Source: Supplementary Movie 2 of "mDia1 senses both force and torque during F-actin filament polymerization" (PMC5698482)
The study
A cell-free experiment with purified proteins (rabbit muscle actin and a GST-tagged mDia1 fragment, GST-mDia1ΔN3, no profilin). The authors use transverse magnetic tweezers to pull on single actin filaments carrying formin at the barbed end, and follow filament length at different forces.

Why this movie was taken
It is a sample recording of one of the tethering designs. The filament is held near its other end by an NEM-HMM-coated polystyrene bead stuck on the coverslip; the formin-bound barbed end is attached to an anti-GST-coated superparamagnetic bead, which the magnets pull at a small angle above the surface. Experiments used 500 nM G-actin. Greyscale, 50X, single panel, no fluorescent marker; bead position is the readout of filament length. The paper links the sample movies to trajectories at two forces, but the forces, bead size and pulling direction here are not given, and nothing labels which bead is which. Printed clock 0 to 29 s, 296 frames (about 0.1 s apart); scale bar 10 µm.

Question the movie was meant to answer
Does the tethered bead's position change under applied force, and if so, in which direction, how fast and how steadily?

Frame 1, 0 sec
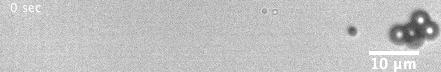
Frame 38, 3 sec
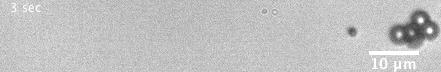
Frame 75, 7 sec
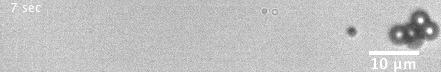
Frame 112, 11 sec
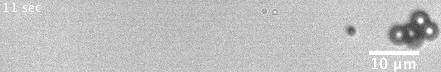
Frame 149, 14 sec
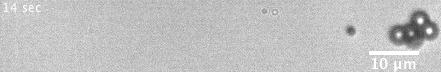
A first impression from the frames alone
Tethered bead creeps sideways in one direction for 24 s, starting long before the fast run. Averaged over each block of contact-sheet close-ups, the bead's mean position shifts to one side by about 0.15 µm per block. The total is roughly 0.4-0.5 µm between the first seconds and about 24 s, while the cluster and the two small fixed particles move about 0.1 µm or less. My notes treated sideways motion as thermal swings about a fixed axis and mentioned an outward wander only after 22 s. A restored thermal swing should not have a drifting mean. By 17 s the sideways shift is as large as or larger than the axial gain that I read as growth. If the tether lines up with the pull, its exit line moves from nearer the centre toward the rim of the nearest cluster bead. A guess is that the filament peels progressively around the curved NEM-HMM surface, so contacts are lost long before the run. A slow turn of the field or a rolling attachment on the magnetic bead could also do this.

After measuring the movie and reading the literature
Tethered bead's resting line shifts sideways before breaking loose
In one recording of one tether, a magnetic bead held by an actin filament shifts its average position sideways by about half a micrometre over 24 seconds, then swings most of the way back with a sudden lurch just before breaking free; a moving point of hold or a second attachment could explain it, and the movie cannot decide between them.

The cause cannot be settled here: the filament is invisible, there is no magnet log, and neither of two other movies repeats the effect (0 of 2). What follows concerns one tether.

The first reader was right about the motion. Relative to the bead cluster, the magnetic bead's mean position moves sideways by about 0.6 µm (20-frame means), 0.8 µm at its extreme. Cluster beads tracked against each other move 3 nm or less. A thermal tether does not produce the trend (z = 10.6, or 3.1 on the most conservative null), although the first 10 s alone prove nothing.

Three corrections. The 'two fixed particles' are optical dust; the cluster itself drifts 0.06 µm the other way, so correction enlarges the shift. 'Creep' is only one reading: the mean is flat before frame 90, 0.25 µm higher and flat for 101-170, then rising, and a ramp fits as well as steps. And the trend is not one-way: after frame 245 the bead swings back by about 0.55 µm and lurches 0.6 µm along the pull in 0.3 s without coming free. Free run at 25 µm/s follows, near the 17±5 µm/s given for free beads at 1.3 pN.

A hold point that shifts on the NEM-HMM bead explains all of this (about 40%). So does a second filament that swings the bead and then gives way (about 30%). A turning pull is less likely, because the shift starts before the force step and reverses in 2 s, and the released bead runs at -0.2±0.8°; but that says nothing direct about earlier pull direction. An off-centre bead turning or glass contact remain possible.

Several measurements went against me. Movie 3, with the same anchor type, shifts only 0.13 µm in 71 s. Movie 1, without NEM-HMM, wanders 0.3 µm. Peeling round the curve fits the early axial gain only after the fact and cannot give the 1.6 µm gained later. Sideways noise seemed to favour a second tether, but the same measure goes the wrong way with force in Movie 3, so I dropped it.

The paper plots this movie's axial trace only (Supp. Fig. 6), by my alignment from about frame 60 to 241, so reversal and lurch fall outside. Its Discussion names sliding over NEM-HMM beads, cannot fully exclude it, and says large stepwise jumps were not observed. One jump in one movie, just before breakage, does not overturn the growth rates. It is a modest caution: look at the sideways coordinate too.

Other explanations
1. Second filament or contact (V-shaped tether), one arm lengthening so the bead swings to the other arm's line, then that arm giving way. About 30%. FOR: explains swing, reversal and jump; the paper says rare multiple tethers give sudden position changes. Sideways noise gives 1.9 pN (95% 1.1-3.1) in the nominal 0.8 pN stage and no change at the force step, as extra restraint might. AGAINST: no second filament visible; and the noise method fails its check in Movie 3 (2.6 pN at nominal 2; 1.7 pN at nominal 3), so I give that noise evidence no weight.
2. Off-centre attachment with bead rotation about the pull axis. About 12%. FOR: off-centre attachment is known for 2.8 µm beads. AGAINST: averaged bead image constant (r at least 0.998; insensitive to spin); does not give a 0.6 µm axial jump easily.
3. Turn of the pull or field. About 10%. FOR: magnets move between forces; field orientation sets mean y in lateral tweezers. AGAINST: the 0.25 µm shift precedes the force step at about frame 170; reverses within about 2 s; run not tilted. Magnet log not available.
4. Filament or bead contact with glass: about 8%; Movie 1's excursion favours it.
5. Thermal wander: rejected for 24 s, not for the first 10 s. Stage drift or tracking error: rejected by cluster-relative tracking and the 3 nm null.

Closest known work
Nearest: PMC5698482 (source; opened): same recording, axial trace; sliding over NEM-HMM and multiple tethers named as possibilities. Left as new: the sideways shift, its reversal, and one axial jump outside the plotted segment, in one tether.
PMC5831119 (lateral magnetic tweezers, DNA; passages opened): field orientation changes mean y; off-centre attachment and surface friction for 2.8 µm beads. Differs: no actin, no moving anchor reported in the passages read.
PMC5969902 (mDia1 under tension; passages opened): formin release under force, cites the source; no anchor shift in the passages read.
PMC7583892, PMC12895231, PMC3411724: search openings only, not opened.

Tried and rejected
Small particles as fiducials: optical dust (10). Thermal AR(1): rejected for 24 s, not the first 10 s (7). Creep against steps: undecided (11). Coincidence of y edge (frame 92) and x edge (frame 99): suggestive only (12). Sideways noise as a force or second-tether test: fails its check in Movie 3 (34), discarded. Run direction as proof of a constant earlier pull: too weak (34). Fast x-y correlation: 0.11 and -0.01 (11). Bead image as spin or height readout: no change, low sensitivity (11). Printed clock as a check for dropped time at the jump: automatic detection failed (34); contact sheets read 25 s at frame 253 and 26 s at frame 262, consistent with 0.1 s frames, but an acquisition gap is not independently excluded.

